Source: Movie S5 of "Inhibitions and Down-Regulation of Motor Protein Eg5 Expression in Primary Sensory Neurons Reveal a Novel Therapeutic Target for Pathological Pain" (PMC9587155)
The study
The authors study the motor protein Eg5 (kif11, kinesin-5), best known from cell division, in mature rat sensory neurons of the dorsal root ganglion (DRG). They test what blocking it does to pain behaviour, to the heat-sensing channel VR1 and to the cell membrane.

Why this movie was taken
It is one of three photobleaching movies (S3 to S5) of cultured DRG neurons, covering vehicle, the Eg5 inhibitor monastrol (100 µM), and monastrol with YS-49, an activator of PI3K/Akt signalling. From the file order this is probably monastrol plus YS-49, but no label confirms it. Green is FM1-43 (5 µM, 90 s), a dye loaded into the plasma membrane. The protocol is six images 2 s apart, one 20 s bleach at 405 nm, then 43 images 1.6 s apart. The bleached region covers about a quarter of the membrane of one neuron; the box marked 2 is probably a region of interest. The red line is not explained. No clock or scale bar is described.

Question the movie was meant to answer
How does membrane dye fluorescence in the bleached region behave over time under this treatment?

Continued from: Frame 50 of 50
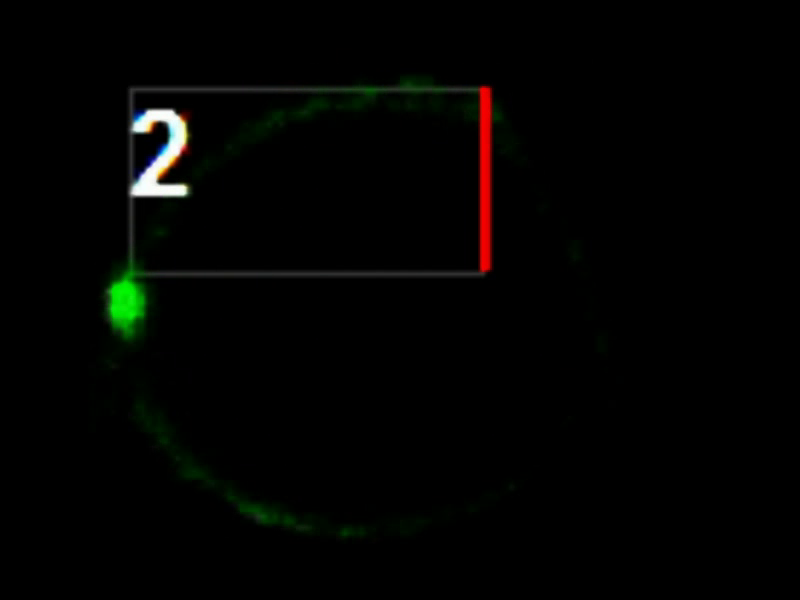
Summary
This cultured DRG neuron carries FM1-43 in its plasma membrane, where dye can move sideways with lipids or exchange with vesicles and the medium. Over the first six images (about 10 s), the labelled arc flickered locally but did not run down. By frame 7, after the roughly 20 s 405 nm exposure, it kept about 10% of its fluorescence. The opposite arc dimmed by about a fifth. Over the next 18 s or so (to frame 18), the arc rose steadily to about 15%, the shoulder roughly doubling, then stayed level while the soma, or stage, shifted one way and back (frames 18–31). A further small step on the crest came with the return shift (frames 31–32), so tilt or focus may explain it. The arc then held near 16–18% to about 69 s (frame 50). No dye front advanced from the bright body or the arc's ends. The soma interior stayed dark apart from one transient spot, but the display shows background as pure black, so weak internal dye could be missed.

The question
Partly answered. FM1-43 fluorescence in the bleached region falls sharply (frames 6 to 7), returns slightly within about 20 s, then stays near a sixth of baseline. Less than a tenth of the lost signal comes back, without correcting for the opposite arc's decline to about 57%. A fixed-box average misleads here: by frame 28 drift has carried crest out and body in, and these nearly cancel. The companion movies, probably vehicle and monastrol from file order, show the same early rise and plateau but recover more, from about 34 to 55% and from 16 to 29% of baseline. Bleach depth and labelling differ, there is one cell per movie and treatment is unlabelled, so no effect of monastrol or YS-49 can be assigned.

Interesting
1. The bright body remains the brightest structure for 69 s beside nearly dark membrane, although its signal falls by about a third across the bleach and by nearly half at the end. The unbleached arc fades too, so this need not be dye flowing into the neuron, and saturation hides some loss. It may be separate debris, a glial remnant, or a stump with a narrow neck. Bleaching the body alone, with glial and neuronal markers and z-stacks, would test continuity.

2. The crest shows two strands before the bleach (frames 1 and 6), and specks lie just outside it later (frame 31). These could be membrane folds, tilt, or an attached satellite glial process; confidence is low. If glia contribute, recovery would mix two cells. Satellite glial staining or electron microscopy would distinguish them.

3. The opposite arc dims although it lies outside the bleached region, with a step across the bleach and then a slow decline. Unbleached membrane in both companion movies does much the same, ending near 63–71%, so a chance focus shift in this cell is an unlikely main cause. Scattered 405 nm light, scan bleaching, lateral loss or dye leaving into the medium remain possible. Mock-bleach controls and fixed labelled cells would separate these.

